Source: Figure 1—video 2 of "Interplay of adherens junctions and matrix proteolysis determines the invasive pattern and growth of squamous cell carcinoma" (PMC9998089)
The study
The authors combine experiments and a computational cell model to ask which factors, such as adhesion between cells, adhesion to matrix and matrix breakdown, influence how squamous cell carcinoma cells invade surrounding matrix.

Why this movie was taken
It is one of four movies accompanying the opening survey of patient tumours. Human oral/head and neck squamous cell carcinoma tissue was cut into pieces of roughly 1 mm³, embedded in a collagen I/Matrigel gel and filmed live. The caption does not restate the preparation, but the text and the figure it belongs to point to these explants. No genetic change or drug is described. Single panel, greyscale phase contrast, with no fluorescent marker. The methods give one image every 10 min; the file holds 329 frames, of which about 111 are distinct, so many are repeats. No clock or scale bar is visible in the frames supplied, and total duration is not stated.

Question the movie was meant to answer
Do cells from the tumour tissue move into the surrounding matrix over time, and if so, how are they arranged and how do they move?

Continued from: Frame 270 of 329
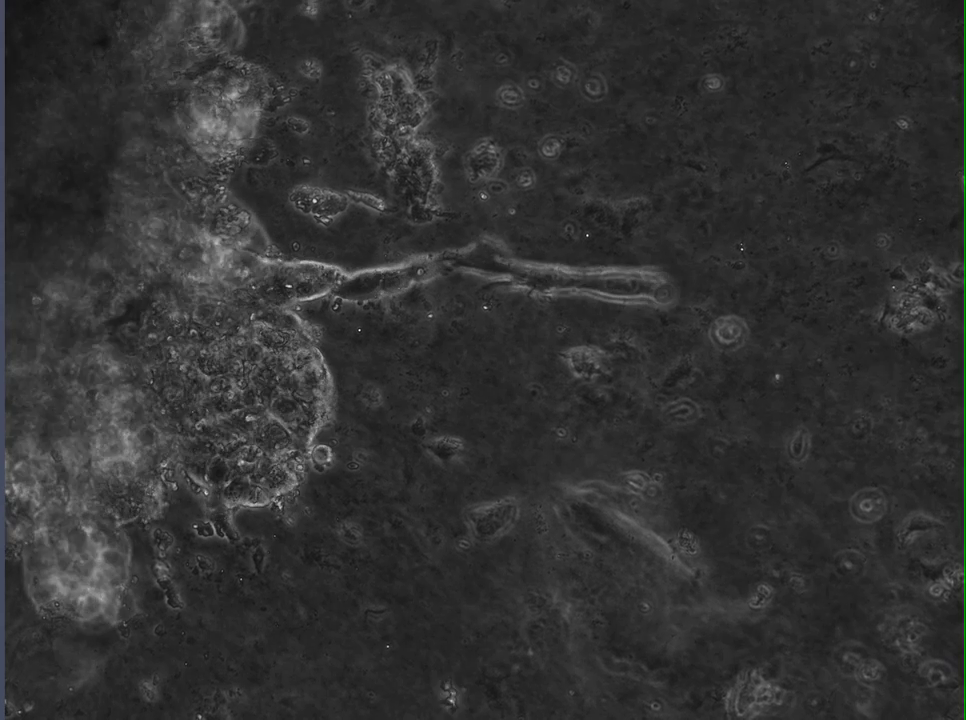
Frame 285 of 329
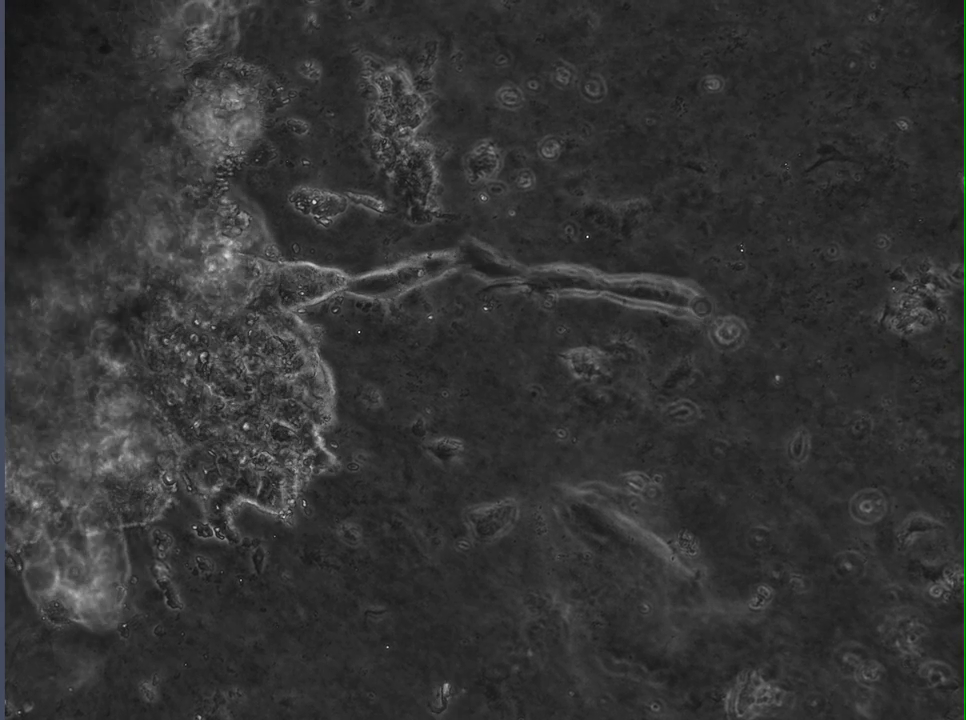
The strand keeps invading as a connected column, now veering away from the large detached clump as its tip closes on a stationary round body in the gel. Its own round body advances with the front and again sits at the very end, so the earlier reading of a trailing passenger is weaker; an incorporated tip cell is plausible. The distal shaft becomes wavy, and late on the old bend shifts back toward the explant while the tip moves forward. Segments of the column are probably slackening and tightening separately rather than being hauled as one rigid rod.

On the broad lobe, the flank bead persists, then is replaced by a pointed flap joined to the margin. That weakens the idea of an extruded or dying cell and favours a protrusive one. The lower edge again draws into a concave arc between the peg and an angular corner, so its earlier rounding was temporary. Probably adhesions there hold against cortical tension. The lobe as a whole barely advances, and no cell clearly detaches.

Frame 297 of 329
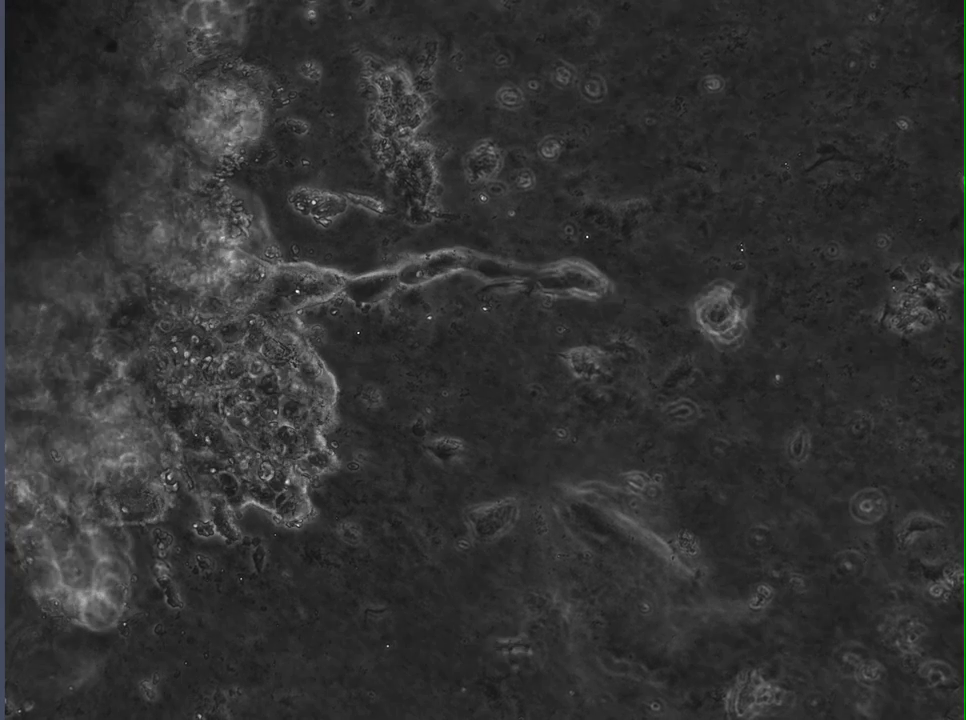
The strand breaks at a neck, and its leading segment separates from the column behind. First the tip creeps forward and meets the round body that had been stationary ahead of it, while the old bend relaxes into a gentle arc and a narrow neck forms well behind the front. Then, between two consecutive views, the column parts at that neck. The column itself withdraws only slightly and ends in a blunt, rounded tip. The long leading segment does most of the shortening: it collapses forward into a compact, rounded mass at the contact site, with both round bodies at its edge.

That pattern fits leading cells that were anchored at the front and under tension, so that when the rear link failed they contracted toward their own grip. It supports the earlier idea of pulling from the front. Junctions probably failed at the neck, although death of a linking cell or active rear retraction could look similar, and a gap in recording could exaggerate the speed. Near the explant, a cell just beyond the base constriction swells and darkens at the same time, perhaps as its own stretch is released. Surrounding clumps hold still, so the gel did not shift.

The broad lobe stays cohesive: its pointed flap shrinks and its lower corner blunts, without clear advance.

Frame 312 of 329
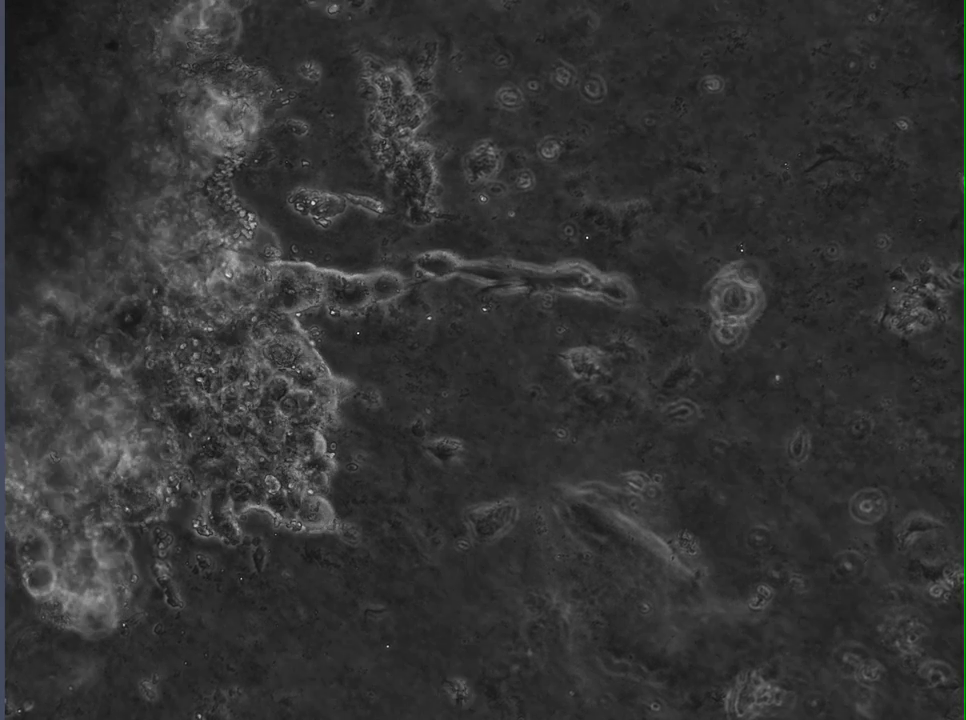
The column behaves differently at its two ends after breaking. Its blunt free end pauses briefly, then creeps forward in small steps, so losing the front cells did not stop invasion and cells newly exposed at the break can probably take over as leaders. Near the explant the column begins to fragment. Just beyond the base its cells round up one after another into cell-sized beads, and the link beyond them thins, leaving only fine strands. The beads hold their places, and the nearest edges back toward the explant. This is therefore better read as rounding of cells already there, probably after tension or adhesion was lost, than as followers flowing into the column. The free end's advance then more likely comes from its own traction than from pushing behind.

The detached mass elongates and shifts slightly farther from the explant, while surrounding bodies stay put, so it is probably a live, motile cluster rather than debris. As it moves, the round body that had been stationary in the gel comes into view at one side, and the strand's former passenger rides at the other. The gap to the column barely narrows, and the two do not rejoin.

The broad lobe's lower corner swells and spreads outward beside the concave arc, and a small pointed outgrowth appears on its upper flank, but its main front barely advances.

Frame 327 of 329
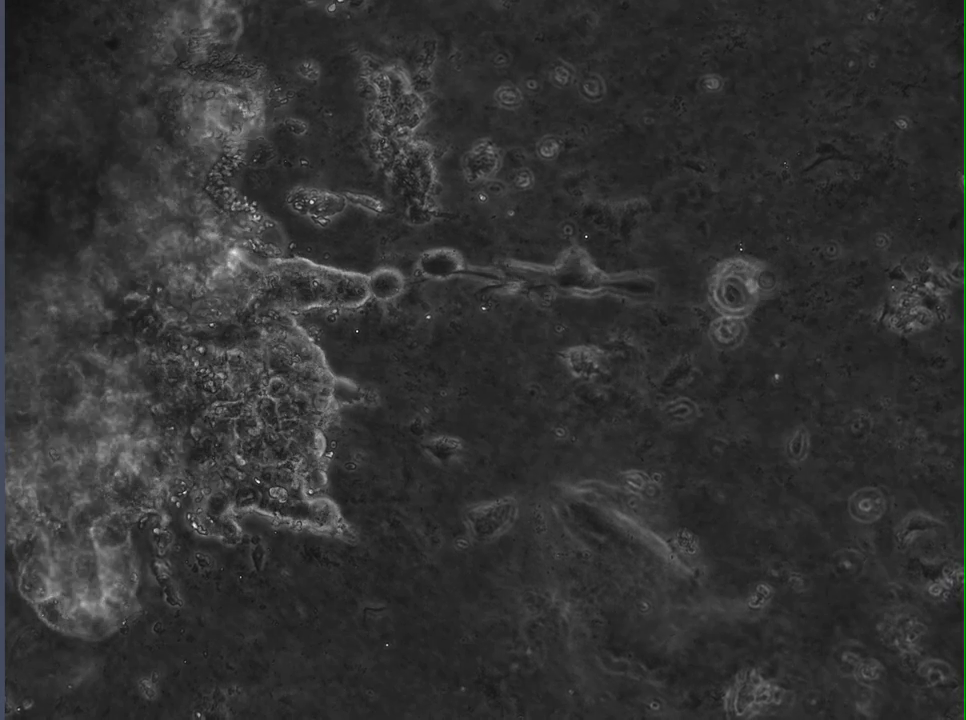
The column comes apart at its weak point, so invasion now proceeds as separate groups. Outside the base clear gel separates its two sides, crossed only by a fine thread that may be a cell tether or a matrix fibre. Each side rounds into a bead, as cohesive cells do when a link fails and cortical tension minimises exposed surface.

The beads do not move apart, while the distal tip keeps creeping outward and tapers. Front cells therefore probably generate their own traction, since nothing behind them is advancing to push. Midway along this segment, a rounded cell-sized bulge becomes a triangular peak, perhaps a cell spreading sideways onto matrix.

The mass detached earlier rounds up and draws away from the stationary round body, which stays where it has always been, so this is loss of overlap rather than division or budding. The passenger body moves around the mass to its far side and remains attached. The mass makes little further headway and does not rejoin the tip.

The broad lobe stays cohesive: its lower arc fills in and flattens while the corner extends into a point, and the small outgrowth on its upper flank lengthens into a peg.

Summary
Times assume the 111 distinct images were all kept at 10-minute intervals (about 18.3 h). At the start the explant already bears one slender projection, which draws back and rounds up by frame 27 (1.5 h). It then extends as a connected multicellular strand, which lengthens and steers repeatedly until frame 285 (16 h). Probably front cells pull on matrix, followers move in from the base, and junctions with actomyosin hold the column together; none of these molecules is labelled. Material inside the shaft moves outward at nearly the tip's speed, which supports followers over simple stretching. The broad lobe beside it stays cohesive, reshaping and making a few pegs, with little net advance except late spreading at its lower corner.

Around frame 297 (16.7 h) the strand parts at a neck. Its leading segment collapses forward into a rounded mass, while the column behind withdraws only slightly. By frame 312 (17.5 h) the column's free end has crept out again, but its cells near the base are rounding into beads, and by frame 327 (18.3 h) clear gel, crossed by a fine thread, separates them. The column can therefore advance far while connected, but narrow links can fail.

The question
The movie clearly answers whether cells leave the tissue and how they are arranged: they enter the gel mainly as one narrow, connected strand (compare frames 1, 141, 207 and 285), while most of the margin stays put. Stationary neighbouring clumps exclude gel drift. The strand moves in small steps with changes of heading, and later breaks into groups (frames 297–327). No single cell clearly leaves the strand, unlike the companion single-cell movie, where many cells lie separately in the gel. One or more lone, fast, shape-changing cells crawl through the gel, near the lower lobe from frame 1 and farther away later; none is seen emerging, so their origin and type are unknown.

The movie answers how they move only partly. The forward collapse of the front segment and the continued advance of the free end ahead of stationary beads favour traction at the front, but they do not exclude pushing earlier. It cannot show matrix breakdown, or prove that strand cells are carcinoma rather than stroma.

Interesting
1. After the strand reaches it at about frame 57, the tip's round body moves about one of its own diameters per hour until frame 141, and about 1.6 per hour from then to frame 294. Leaders may have matured, or the matrix may have become easier to cross. The change is fairly certain; its cause is not, and speed varies between intervals. Test: track labelled nuclei and fibres, with and without protease inhibitors.

2. After the break, the distal strand looks pale and double-edged (frame 327). It may be thinly spread cells or a matrix tunnel partly emptied of cells. The gap left by the front segment shows no such edges, which argues against a lasting tunnel there. Low confidence. Test: membrane label with collagen reflection imaging, then laser-cut strands.

3. The tip's round body lies free and still in the gel until the strand reaches it, keeps a sharp outline throughout, and ends up on the far side of the detached mass. It is probably an attached passenger rather than a leader. The "spur" under the column is likewise an immobile structure present since frame 1, along which the strand ran. Moderate confidence. Test: nuclear and keratin labels to identify cells, with collagen reflection imaging.

